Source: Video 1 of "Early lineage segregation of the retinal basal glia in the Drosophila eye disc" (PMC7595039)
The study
The authors use lineage tracing, marker staining, genetic manipulation and live imaging to ask how the subtypes of retinal basal glia (surface, wrapping and carpet glia) are related and when their fates are set.

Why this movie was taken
To follow individual glia in living tissue. A third-instar larval eye disc was dissected and cultured ex vivo at 25 °C. Red: repo-nRFP, nuclei of all retinal basal glia. Green: Mz97>GFP, the wrapping glia marker; red and green together look yellow. Single panel. Z-stacks were taken every 5 min (30–60 slices, 1 µm interval). The clock (h:min:s) runs from 0:00:00 to 4:00:00, although the legend says 10 h of culture. The legend mentions an arrow on one glial cell; these frames instead show a blue-cyan line and, in the last frame, a pale spot. These are overlays, not signal, probably the track of a followed cell. The scale bar length and the orientation of the disc are not stated for the movie.

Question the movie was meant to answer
How do individual retinal basal glia behave over time, in position and in marker expression?

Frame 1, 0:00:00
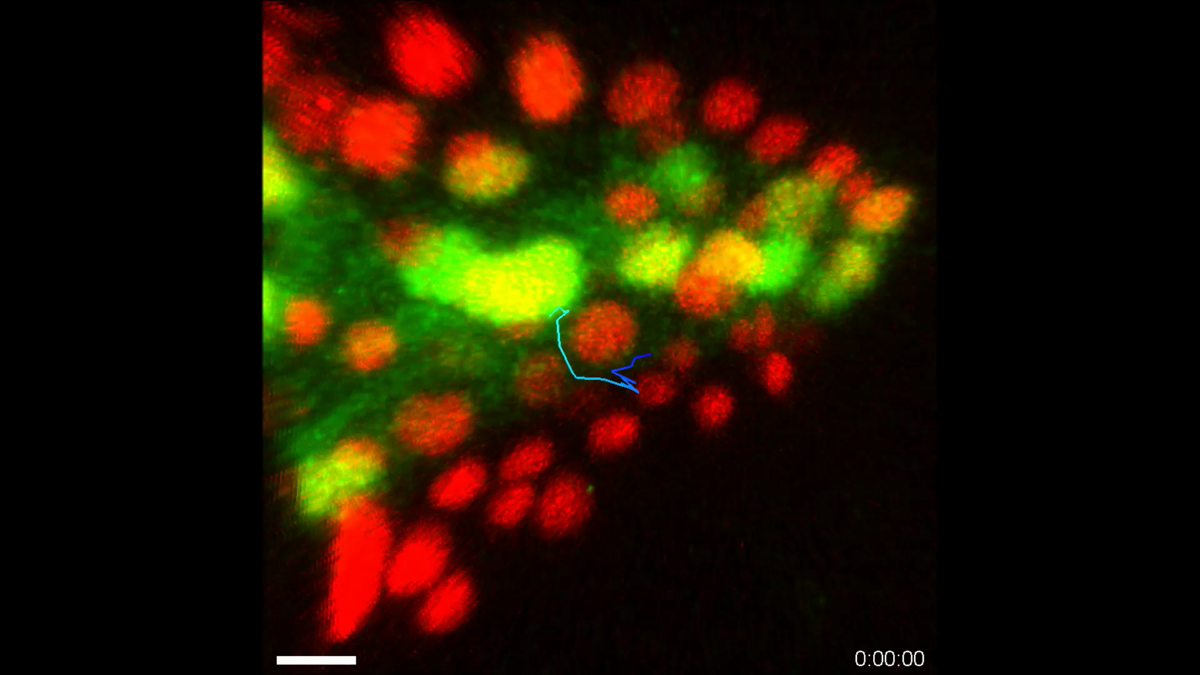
The retinal basal glia lie beneath the developing photoreceptors of the larval eye disc. From other work, these glia enter the disc through the optic stalk. Surface glia spread over the basal side, a pair of very large carpet glia forms a sheet, and wrapping glia differentiate where they meet photoreceptor axons, which they ensheath and accompany toward the brain. FGF from photoreceptors helps trigger that switch. Repo-nRFP marks every glial nucleus here, while Mz97>GFP reports the wrapping program, so the movie can test whether a glial cell changes position, marker state or both.

At the start, the population is already mixed. Glia along both flanks carry Repo but little or no Mz97 signal, consistent with surface or still-uncommitted cells. Strong Mz97 cells occupy the interior, where fainter GFP between nuclei probably comes from wrapping-glia cytoplasm and processes. Several nuclei have intermediate Mz97 levels, which could mean cells are switching the marker on, although signal overlapping in depth could look the same. The largest bright mass may likewise be several adjacent cells.

The overlaid track passes between the strongly Mz97-positive mass and weakly positive or negative neighbours; a single frame cannot show which cell made it, or in which direction.

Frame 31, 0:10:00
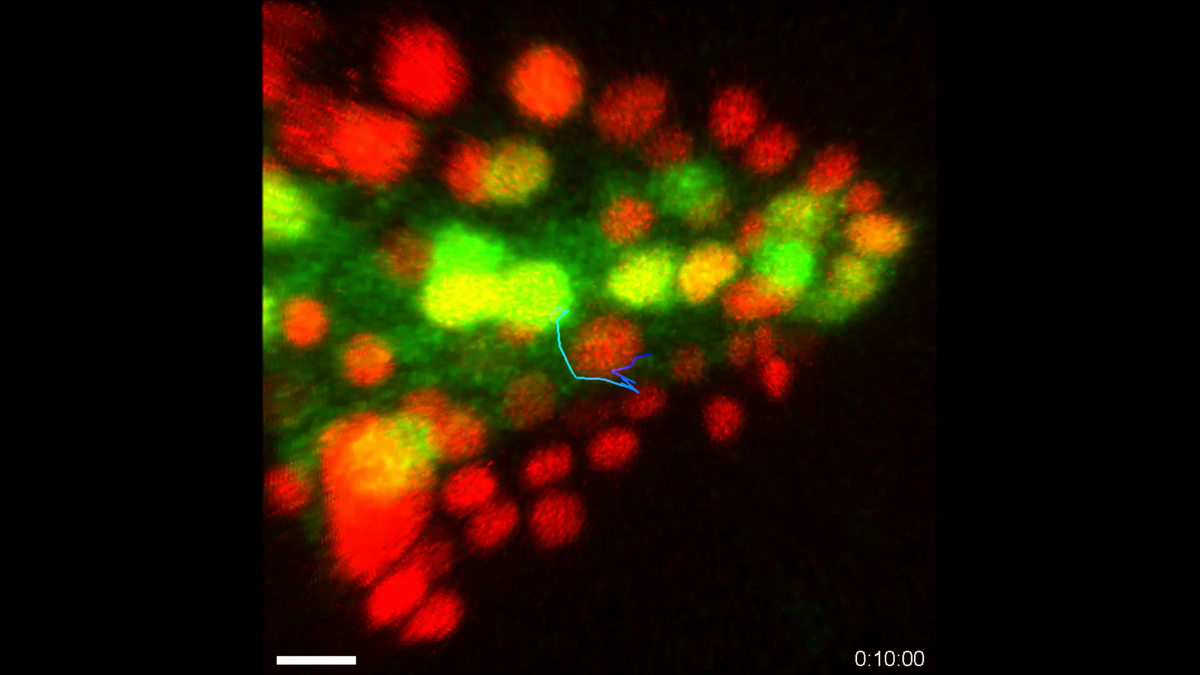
The glia are changing position faster than they change fate. Neighbours rearrange within ten minutes, but no cell clearly gains or loses Mz97. Part of the movement is a shift shared by much of the disc toward the lower flank, about a quarter of a nuclear diameter, probably the explant settling. Local moves stand out against it: toward the narrow end, a Repo-rich nucleus and an intermediate-Mz97 nucleus that overlapped have separated by about a nuclear width, and near the upper flank an Mz97-positive nucleus has slid away from a Mz97-poor one. Nuclei may be moving within stretched cells, or whole cells may be migrating; without a membrane label these look alike.

The large Mz97 mass now resolves into at least three lobes, supporting the view that it is several adjacent wrapping glia. At the lower flank, an Mz97-positive nucleus has slid about one diameter and keeps its outline while overlapping a very bright Repo body, so its mixed signal is probably superposition in depth, not marker loss. GFP also turns over too slowly to report a rapid switch-off. The Repo body has broadened in one step to about three ordinary nuclear lengths. It could include a carpet-glia nucleus, since in other eye discs two large carpet nuclei sit one on each side of the posterior margin (PMC6449730), or it may be several stacked nuclei; its signal is too bright to separate them.

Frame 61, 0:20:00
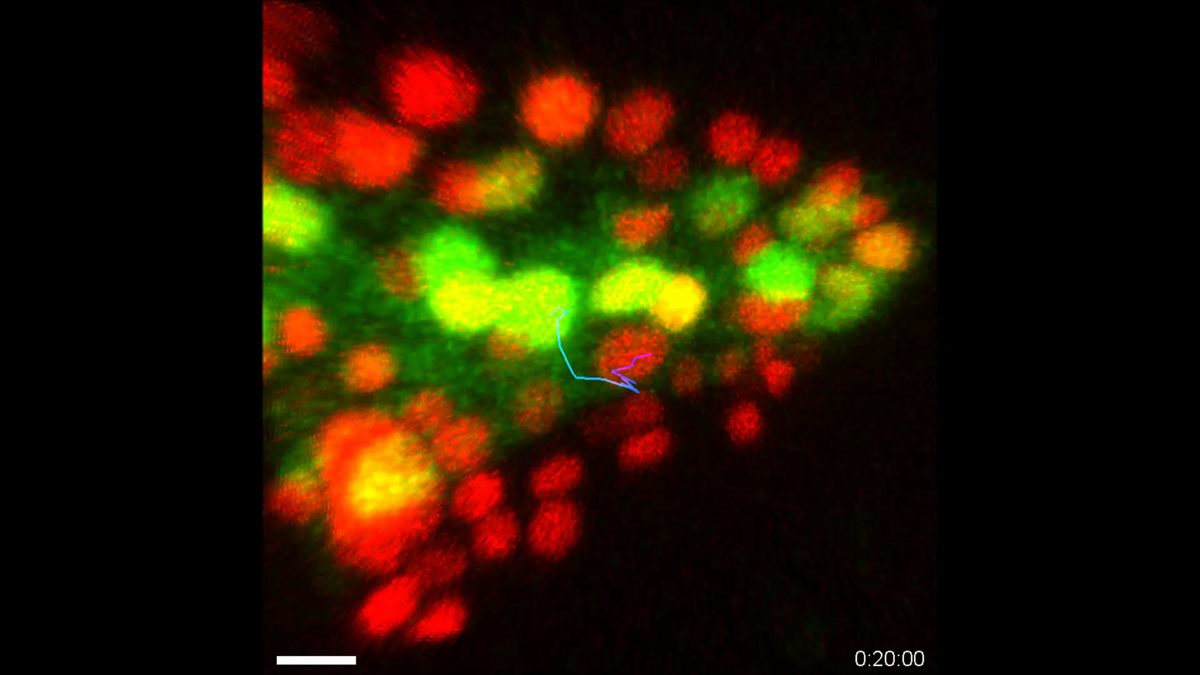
Individual glia keep shifting relative to their neighbours, and position again changes more clearly than fate. In the interior, an intermediate-Mz97 cell has moved about three quarters of a nuclear diameter toward the broad end, closing the gap to its strongly Mz97-positive neighbour until their nuclei touch or overlap. The explant as a whole is still drifting toward the lower flank, so this move runs across the general drift and is much larger than it. That argues for active movement, probably the cytoskeleton pulling the nucleus through the cell or the whole cell migrating along axons or other glia.

The same nucleus is smaller, rounder and brighter in both Repo and Mz97. A joint rise points to compaction or a change in depth, perhaps with overlap from its neighbour, rather than the wrapping program switching on. Rounding before division is possible, but nothing yet shows mitosis.

Nearby, a Mz97-poor nucleus has become elongated and pointed, as if squeezed or pulled. At the flank, the Mz97-positive cell now projects within the Repo mass without fading, supporting superposition over marker loss.

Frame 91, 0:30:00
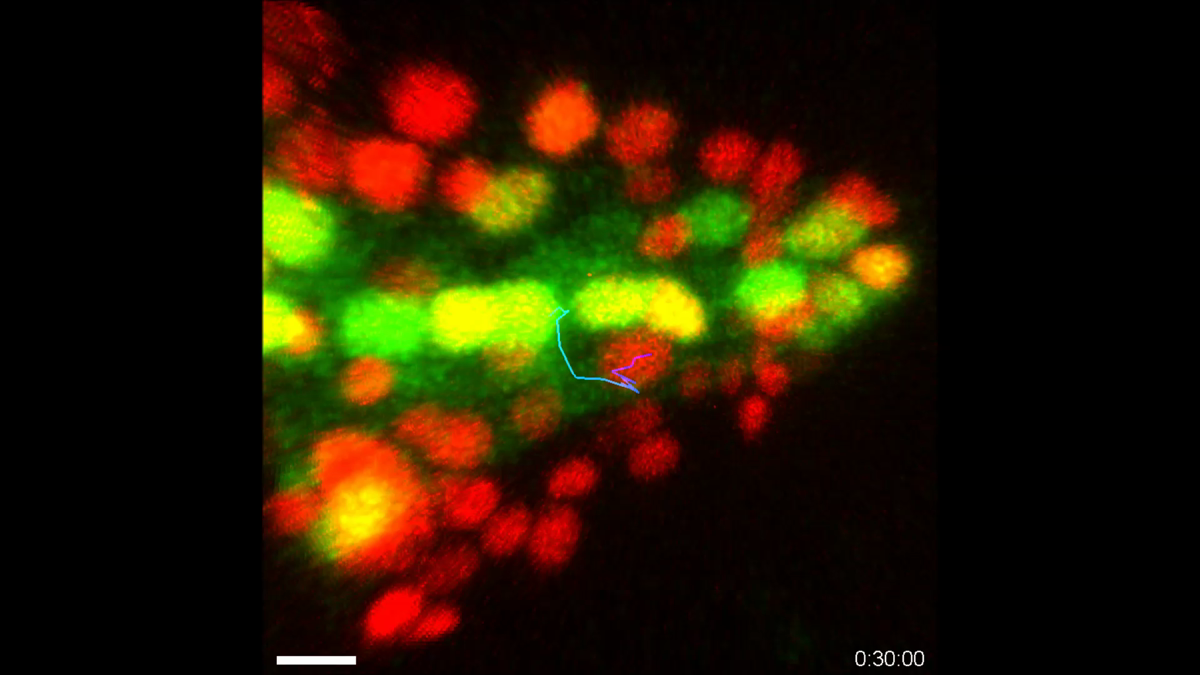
The wrapping glia are rearranging along a shared axis. In the interior cluster, the cell with the highest Mz97 relative to Repo slid about one nuclear diameter away from the narrow end, past a Mz97-poor nucleus that barely moved, so three stacked nuclei now lie in a row. Its neighbours shifted far less, so explant drift cannot explain this. The cell, or its nucleus, is probably being pulled along a process or axon bundle by the cytoskeleton, though the track it follows is not visible.

The nucleus that had rounded up nearby is larger and oval again, still touching its partner, so its compaction was transient and preparation for division is now less likely; squeezing or a depth change fits better.

A strongly Mz97-positive cell now overlaps a Mz97-poor nucleus at the field's broad-end edge. It probably moved into view, since a ten-minute switch-on would be too fast for GFP to build up and mature. Again position changes, while marker identity appears to hold.

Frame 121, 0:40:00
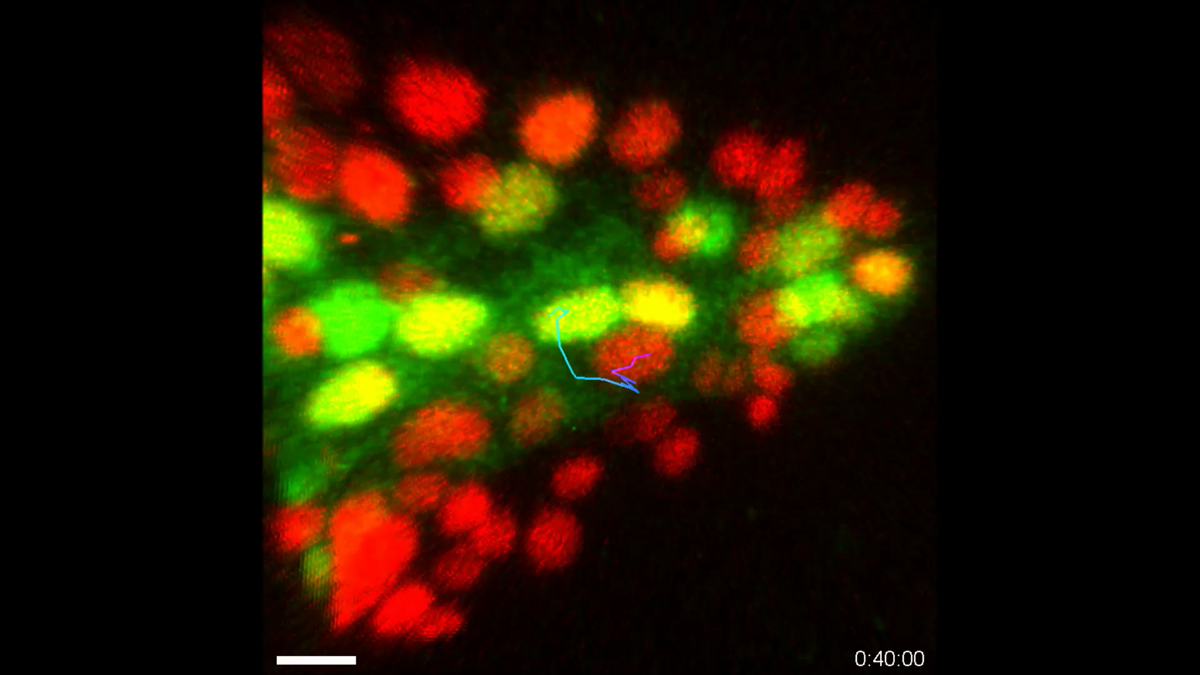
The wrapping glia are still rearranging, now in both directions along the disc. Several Mz97-rich nuclei in the interior row slid toward the broad end by roughly a third to a half of a nuclear width, while the Mz97-poor nuclei beside them hardly moved. Near the narrow end, a strongly Mz97-positive nucleus went the other way, exposing a Repo-rich neighbour. Such opposed movements fit cells or nuclei being moved individually along axons or glial processes better than explant drift.

The large interior mass has opened up, confirming that it was several cells. An isolated, elongated Mz97-positive nucleus now lies between it and the flank. It could have come from that mass, the broad-end edge or the flank group; a ten-minute step is too coarse to tell.

At the lower flank the Mz97 signal has separated from the Repo mass: a small, fainter Mz97-positive patch now lies outside it, toward the field margin, further along the outward path the cell was already taking. The wrapping glial cell has probably slid off and is leaving the imaged volume, so its mixed signal was superposition. The Repo body left behind has shrunk to a narrow wedge, through a depth change, rotation or the parting of stacked nuclei. No fate switch is evident.

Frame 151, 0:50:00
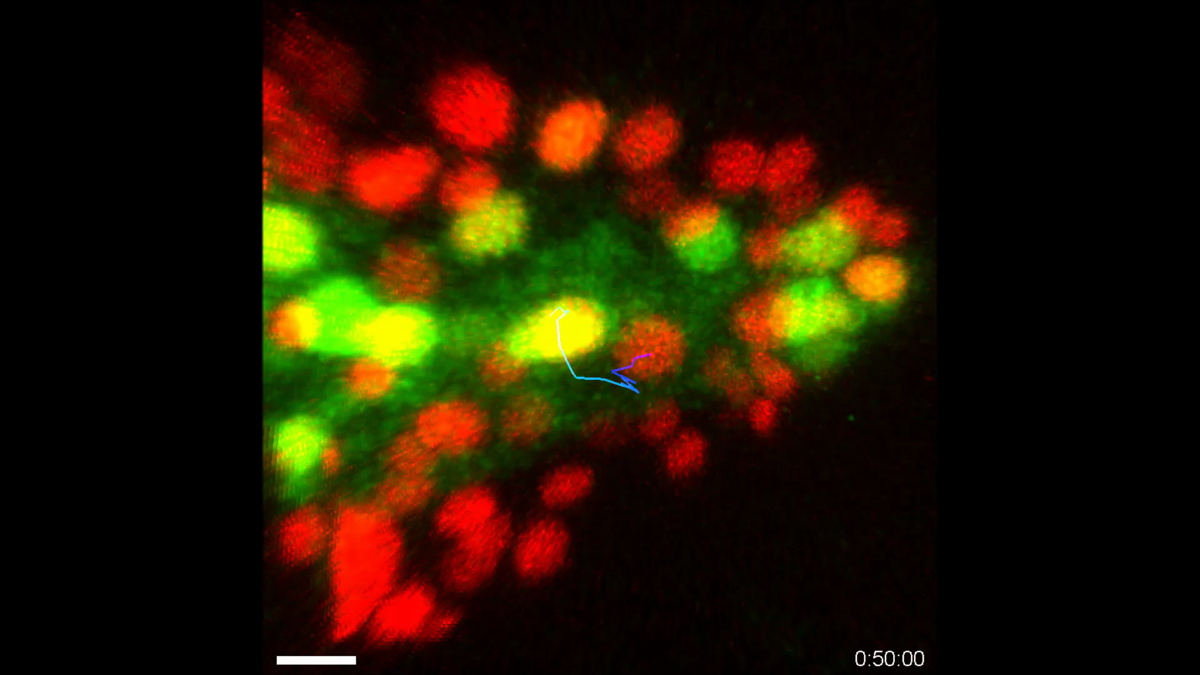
The wrapping glia are again streaming toward the broad end, while glia along the adjacent flank slip the other way. In the interior row, the Repo-rich, Mz97-positive nucleus travelled about one nuclear length and now probably overlies its Mz97-dominant partner: two distinct nuclei have become one elongated, brighter body. That brightness is best read as summed signal, not new Mz97 expression. Further along, another Mz97-positive nucleus closed up against its neighbour.

The Mz97-poor nucleus beside the first pair edged toward the narrow end instead, as did two Repo-rich flank nuclei, by up to about half a nuclear width. Drift of the whole explant cannot produce both directions, so the wrapping glia or their nuclei are probably being pulled along axons or glial processes, although differential tissue deformation could contribute.

The isolated elongated Mz97-positive nucleus is gone from its place; a rounder one near the broad-end edge is probably the same cell. No cell clearly switches fate.

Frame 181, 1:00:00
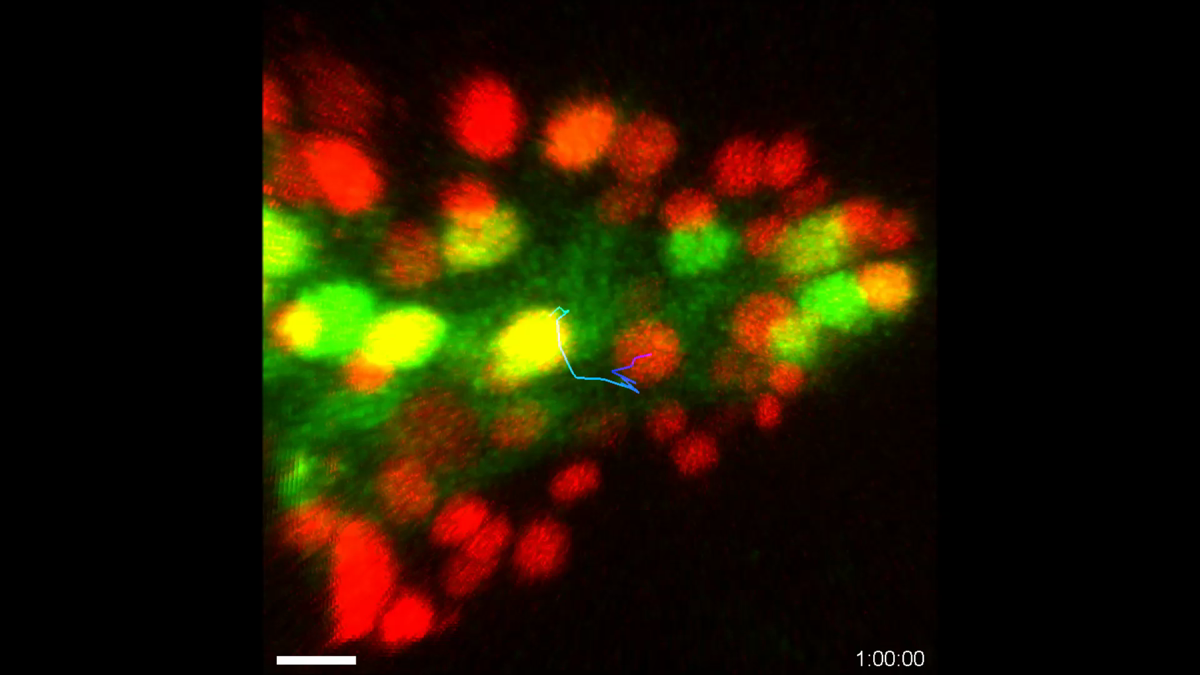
The glia are still moving as individuals, and one Mz97-poor cell is probably entering division. On the lower side, a compact, bright Repo nucleus has been replaced by a round body about one and a half times as wide and less than half as bright, and the wrapping-glia GFP is locally weaker across it. Breakdown of the nuclear envelope would spread nRFP through a rounded mitotic cell in just this way, and the rounded cell would displace the surrounding processes. A depth change could also blur the nucleus; two daughter nuclei would settle it. In other cultured eye discs Repo-positive glia divide often, but Mz97-positive ones were not seen to (PMC5042436).

In the interior row, the brightest wrapping-glia nucleus moved about a third of a nuclear length further toward the broad end, partly covering a Mz97-poor neighbour, while the next nucleus ahead shifted slightly the other way. The streaming is therefore not a uniform flow. At the upper flank, a Repo-rich, Mz97-poor nucleus moved about half its length toward the broad end and turned, so motility is not limited to wrapping glia.

Near the narrow end, a merged body has separated into a Mz97-rich, Repo-poor nucleus, now touching the tip cell, and a dimmer intermediate one, so its mixed signal was at least partly superposition. The Mz97-positive cell at the broad-end edge has faded, probably by leaving the imaged volume.

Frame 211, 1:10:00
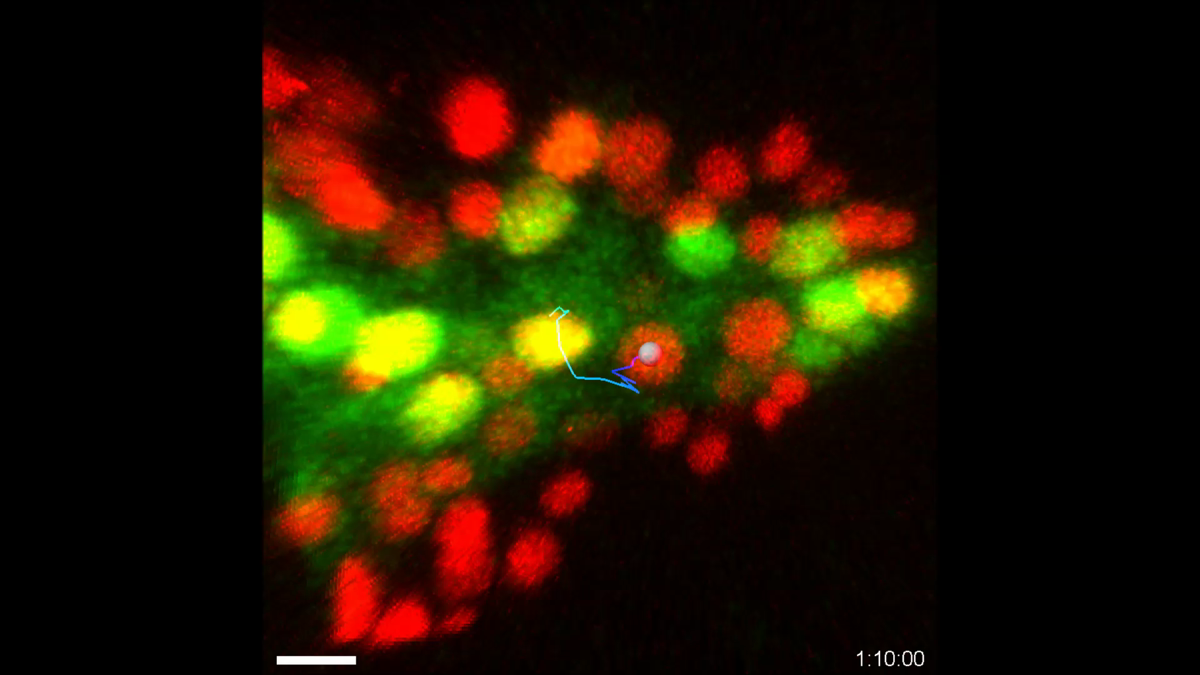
The suspected division now has its likely products. Two compact, Repo-bright, smaller nuclei flank the place where the broad, dim Repo body lay: one stands free toward the lower flank, and the other lies toward the interior, largely covered by a Mz97-positive nucleus that has arrived over or under it. They are a little over one parental diameter apart, as expected if nRFP has returned to two daughter nuclei. The move itself was not caught between time points, so division is probable, not proven. The overlapping Mz97 belongs to another cell, since ten minutes is too short to build up that much GFP.

The glia also keep trading positions. Near the upper flank, a Mz97-positive nucleus moved over half its length toward the narrow end, against the earlier stream, while its Mz97-poor neighbour barely moved and now stands exposed. Wrapping glia therefore move both ways, probably pulled along axons or glial processes. In the interior, the elongated bright body has separated into a strongly Mz97-positive nucleus and a dimmer, Mz97-poor one, confirming that its shape was partly overlap.

The tracking marker now sits on a Repo-rich nucleus with little Mz97 at one end of the track, identifying the followed cell, which probably begins its path there. Its Mz97 signal is no higher than that of the tissue around it.

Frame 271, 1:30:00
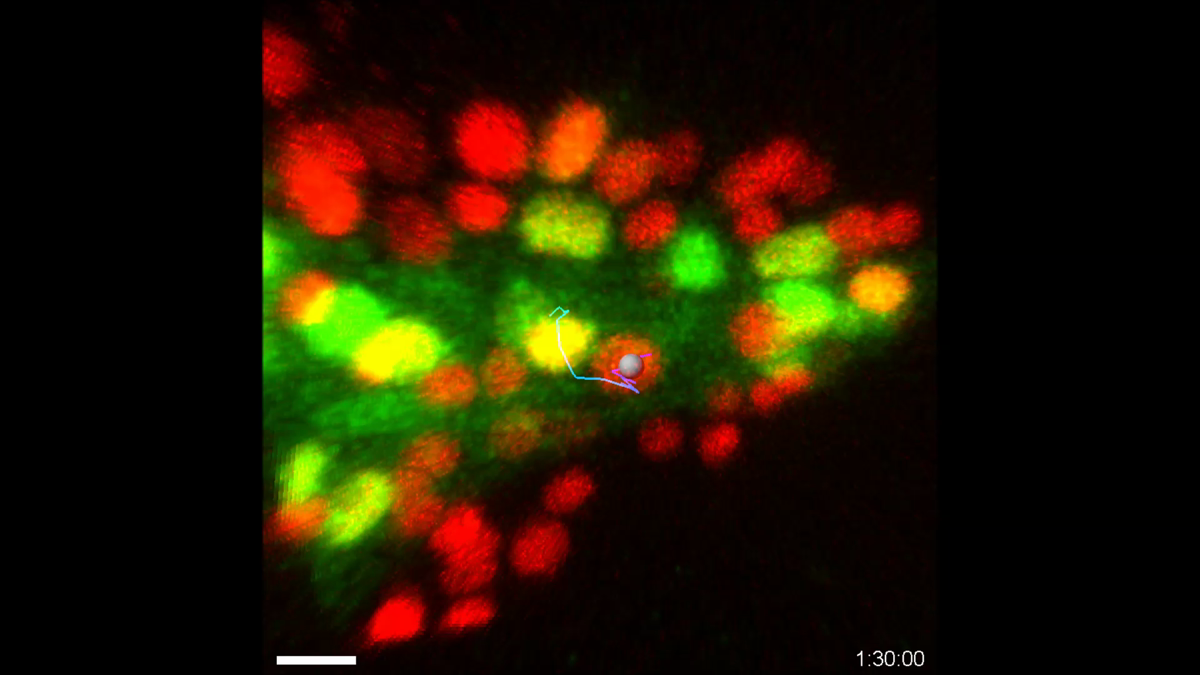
Wrapping glia are not confined to the interior: one is crossing toward the Mz97-poor cells of the lower flank. This Mz97-positive nucleus travelled nearly two nuclear lengths toward the flank and broad end over twenty minutes, at a fairly steady pace, while nearby flank nuclei moved much less. Such directed travel fits migration, or pulling of the nucleus along a glial process. The traveller now looks richer in Mz97 relative to Repo, so superposition probably explains its earlier mixed signal. A second Mz97-positive cell appeared beside it at the broad-end edge, probably by entering the imaged volume.

Its departure fully exposed a compact, Repo-rich, Mz97-poor nucleus. After ten minutes this nucleus and its smaller partner toward the flank lay on either side of the place where the broad, dim Repo body had been, which strengthens the reading that a Mz97-poor glial cell divided there; both remain Mz97-poor.

Near the narrow end, a Mz97-rich nucleus left the nearly stationary tip cell and now overlaps a Repo-rich neighbour.

The followed Mz97-poor cell moved about a third of a nuclear diameter along the marked track toward a strongly Mz97-positive cell, which it now touches, supporting the inferred direction. Contact has not yet visibly changed its marker state.

